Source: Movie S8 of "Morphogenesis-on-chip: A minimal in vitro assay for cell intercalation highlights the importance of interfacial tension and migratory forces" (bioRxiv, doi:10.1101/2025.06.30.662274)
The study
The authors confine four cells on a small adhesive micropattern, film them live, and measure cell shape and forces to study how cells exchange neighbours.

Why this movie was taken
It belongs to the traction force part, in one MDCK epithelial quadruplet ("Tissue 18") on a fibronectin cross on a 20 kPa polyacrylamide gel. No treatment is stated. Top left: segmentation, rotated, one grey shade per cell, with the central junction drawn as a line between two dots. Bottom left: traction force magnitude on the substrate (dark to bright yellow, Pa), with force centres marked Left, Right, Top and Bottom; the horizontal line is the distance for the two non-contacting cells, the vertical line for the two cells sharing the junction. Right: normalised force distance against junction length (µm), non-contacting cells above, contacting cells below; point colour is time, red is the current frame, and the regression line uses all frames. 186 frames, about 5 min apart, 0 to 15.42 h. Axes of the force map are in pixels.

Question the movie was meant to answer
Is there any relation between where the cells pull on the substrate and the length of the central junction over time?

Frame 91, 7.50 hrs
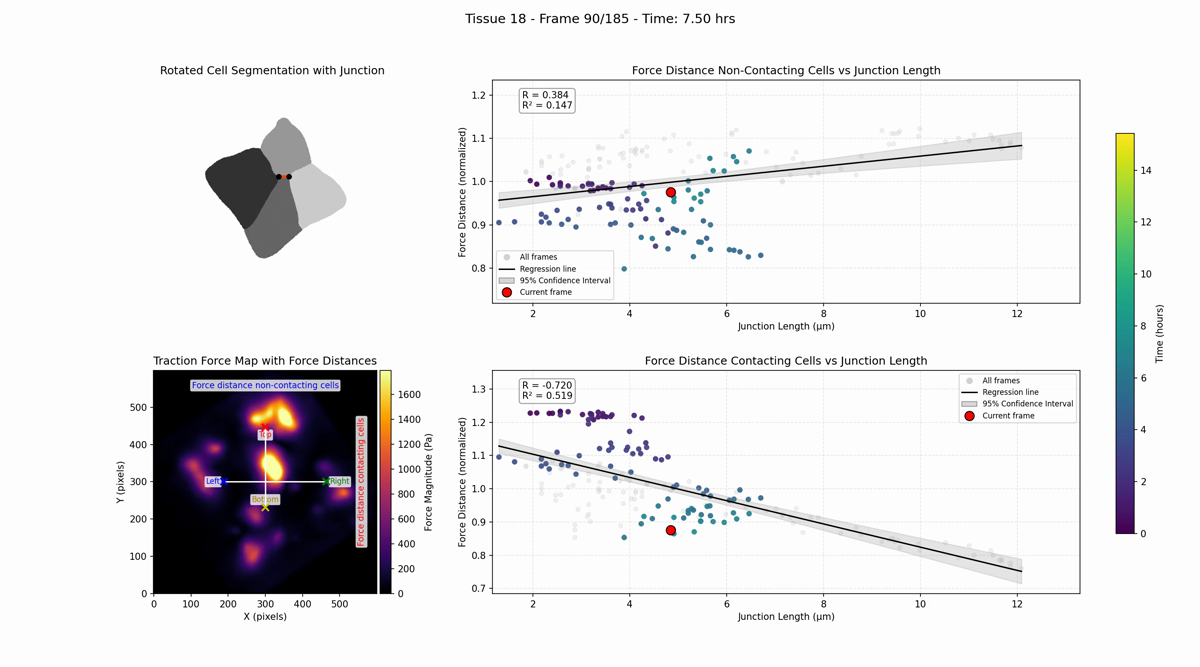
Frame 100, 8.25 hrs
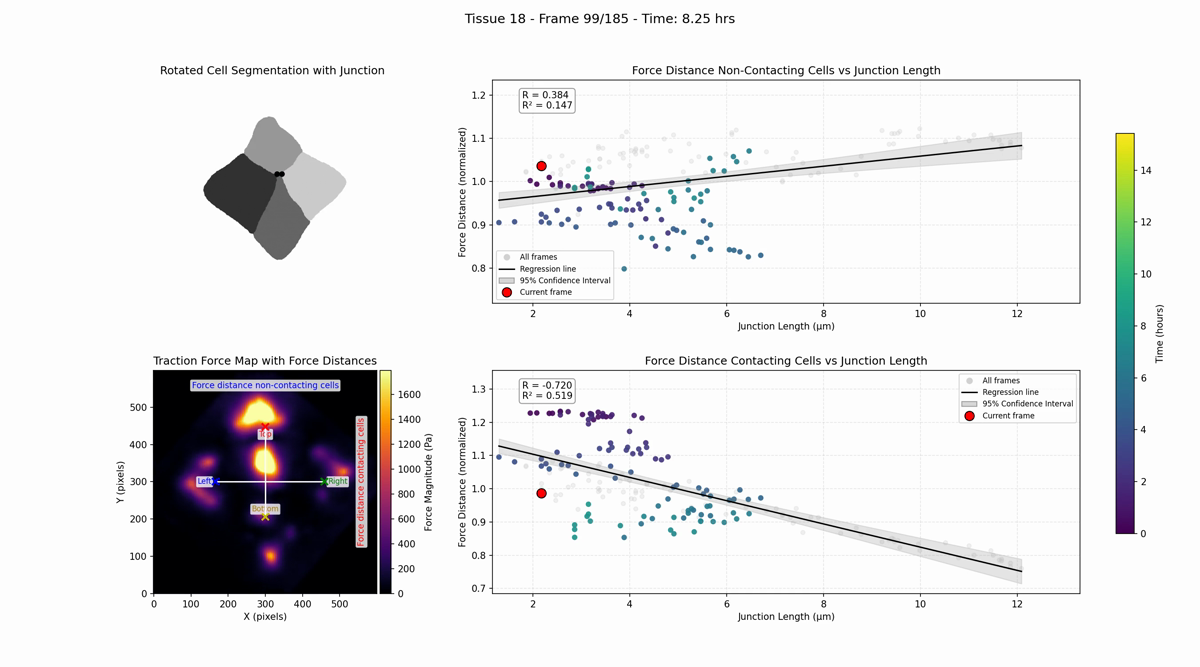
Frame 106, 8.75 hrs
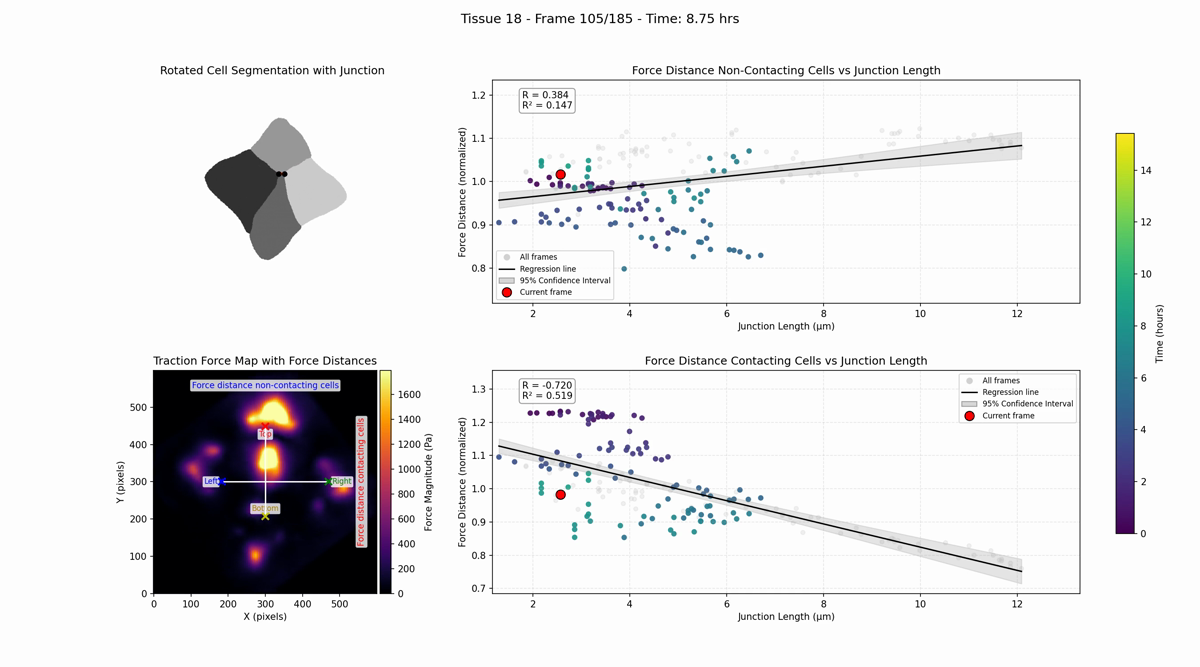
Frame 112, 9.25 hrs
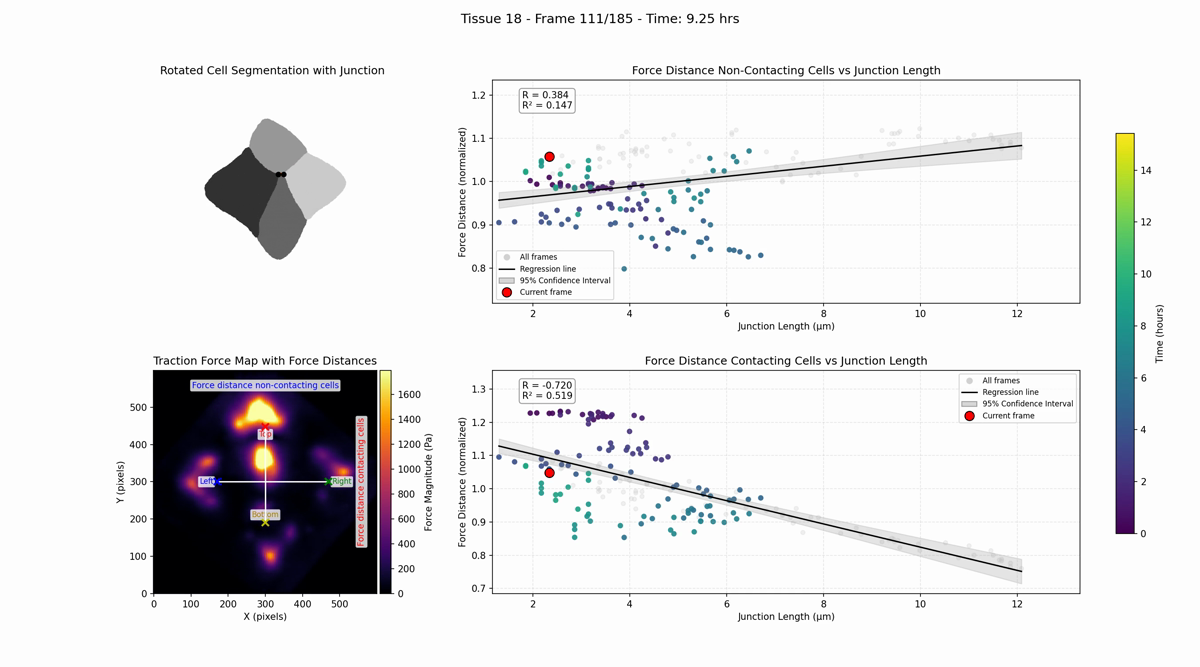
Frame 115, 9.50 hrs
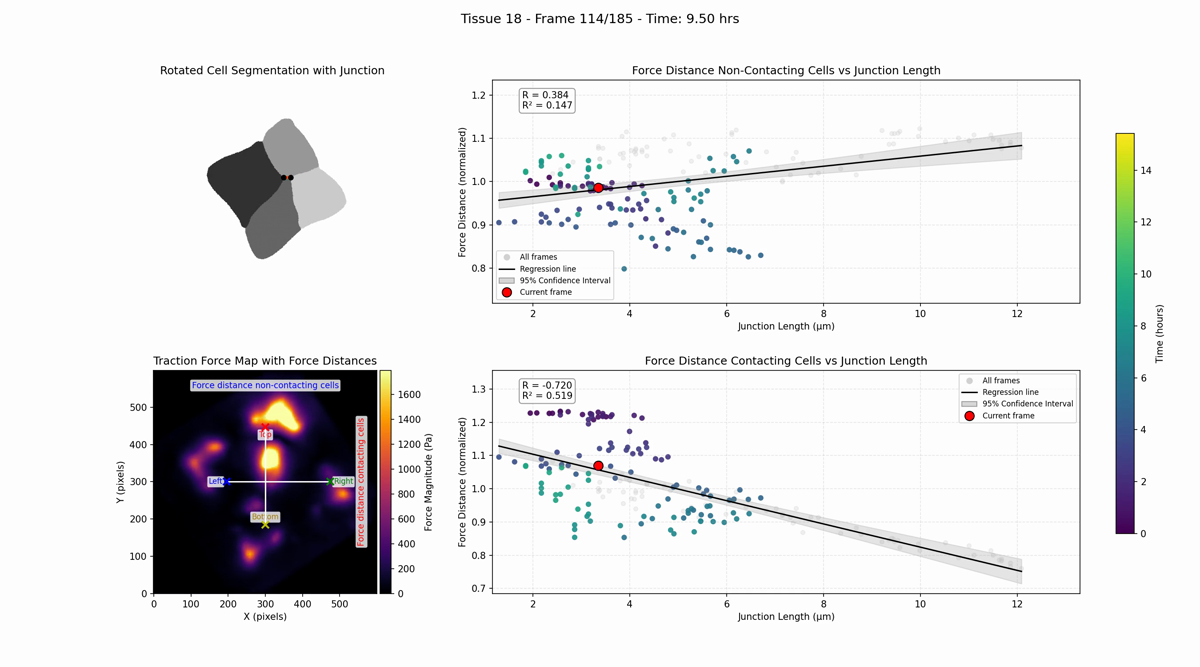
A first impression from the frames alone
Traction becomes polarised toward the top cell, possibly a local force dipole that unloads the central junction. Seen: early traction is spread over outer patches of all four cells. From about 7.5 h the two strongest regions, both saturated for much of the time, are the top cell's outer end and the vertex. The bottom cell's outer grip is much weaker, yet the bottom cell becomes the largest. Known: substrate tractions must sum to about zero, and traction imbalance within a cell reports force carried by its junctions. Inference: the vertex patch may balance much of the top cell's pull locally, so less tension crosses to the bottom cell. That could help explain why the junction extends late and stays long. Magnitude alone cannot show this.

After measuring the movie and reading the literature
Pulling concentrates on one cell and the centre
In one four-cell island the pulling force on the gel becomes concentrated at the outer end of one cell and near the meeting point of the four, but the shared junction lengthens hours later, while the opposite cell's grip is recovering, so the idea that unloading made it grow is not supported.

Two tests this finding needs cannot be run here: the movie gives no traction vectors and no force across the junction. The result concerns 1 of 1 quadruplet.

Four MDCK cells sit on a fibronectin cross, each gripping an arrowhead at the rim. The first reader saw traction become concentrated at the top cell's outer end and at the vertex, and proposed a local dipole that unloads the central junction and lets it grow.

The polarisation is real. With colours converted to force and cells registered to the map, the top/bottom ratio of outer traction rises from 0.8 at 0-2 h to 4.2 at 7.5-9.5 h, then eases to 3.0; it stays at 2.5 or more in five of five registrations. The top grip more than doubles and the bottom grip roughly halves. The change starts near 2 h, earlier than frame 91. Saturation clips the strong side, so it cannot create the effect.

A local dipole is plausible but loose. The cross has adhesive arms and a central diamond, the late hotspot lies at the junction and inner end of the top cell, and in the one published example with arrows, Fig. 3B, the central patch opposes the top rim. Against this, the hotspot doubles by hour 4, before most of the top grip's rise and while displaced to one side. Its 30-min changes follow the left cell (0.30) better than the top (0.14), and under half of the central traction lies beneath the top cell. I put the dipole at 60%.

Unloading as the cause of lengthening is not supported (10%). Before 7.5 h length does rise with polarisation (0.59) and fall with bottom grip (-0.51). But at peak polarisation the junction is about 2.7 um, near its shortest. It reaches about 11.5 um later, while bottom grip recovers from 100 to about 160 nominal nN. A rough proxy for pull below the junction fluctuates early, is lowest at hour 9 and then rises through the growth; the late rise holds in five of five registrations. These are shared trends of magnitudes, so they do not show that reloading causes growth either. Fig. 2 reports line tension along the junction, not force across it.

None of the five other movies opened shows a traction map in the frames viewed. The paper plots a similar central patch without discussing it in the passages read. Residual traction as a measure of intercellular force is established (PMC4300730). What remains is the timing in one tissue. The authors' vectors, with monolayer stress microscopy, could settle it.

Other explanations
1. Unloading of the central junction causes the late lengthening (about 10%).
For: bottom outer grip falls from 230 to 100 over 0-8 h, before the lengthening. In the first 7.5 h length correlates with polarisation (+0.59) and inversely with bottom grip (-0.51).
Against: at peak polarisation (hour 8, top share 0.82) the junction is near its shortest, 2.7 um. Sustained growth comes while bottom grip recovers to 157-162 and polarisation eases (late r: +0.84 with bottom grip, -0.77 with polarisation). A crude cut proxy, bottom outer plus central |T| below the junction, does not fall steadily: it varies between 317 and 420 in hours 0-7, is lowest at hour 9 (266), then rises to 402 at hour 15. Its rise from 9.5-12.5 h to 14-15.4 h holds in 5 of 5 registrations.
Limits: magnitudes only, the cut crosses the side cells, and the correlations are between trends. Late 30-min changes in length give 0.02 with bottom grip and 0.33 with the cut proxy.

2. The patch is shared by several cells at the hub, or passes load across the junction, rather than balancing the top cell (about 30%). For: over half of central |T| lies under other cells; its short-term changes follow the left cell; at 14-15.4 h it straddles the junction and the bottom cell's share rises from 97 to 203. Against: the assignment to cells shifts with a few px of registration; Fig. 3B vectors oppose the top cell.

3. Display or reconstruction artefact (about 5%). Against: fixed scale, outer patches follow the rotating cell tips, bottom grip changes below saturation; clipping understates polarisation.

4. Area change alone (about 5%). Against: the bottom cell is largest late but has the weaker grip.

Percentages for 2-4 are alternatives to the 60% in the best explanation; 1 is an extra step on top of it.

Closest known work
Nearest: PMC4300730 (Ng et al. 2014, eLife; passages opened). Same: the residual traction under a cell gives the vector force from its neighbours, so a locally balanced cell transmits little net force; force exchange adapts to rearrangement. It states that loop topologies, such as a quadruplet, need a thin-plate model for single junctions. Differs: MCF10A clusters that form spontaneously; no adhesive cross.

PMC10511242 (Ruppel et al. 2023, eLife; passages opened). Same: patterned epithelial cells, traction and monolayer stress microscopy, some focal adhesions on the middle bar of the H. Differs: two cells, optogenetics.

PMC13020755 (napariTFM; opened, no match for quadruplet, intercalation, cross-shaped or imbalance).

Left as new: one description of the timing, in one quadruplet, of top-cell polarisation peaking hours before the junction lengthens. Eight searches were not exhaustive; six are in checks.

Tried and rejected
- Scale from hotspot against vertex motion: poor fit (R2 0.23 in x, 0.63 in y, inconsistent slopes). Scale from traction inside the mask: rises monotonically, no optimum. I used the overlay by eye and a range of scales.
- First right-cell outer sums included the vertical text label; recomputed without that strip.
- Assigning the central patch to single cells: too sensitive to registration to settle its side.
- Central traction as top minus bottom: slope 0.34 overall, late r 0.21-0.25, not a clean match.
- The circular-shift test gave 0 for late correlations but does not guard against shared trends; not relied on.
- Sixteen junction-length points were not recovered and were interpolated; 13 fall between frames 141 and 184, during or just before the growth.

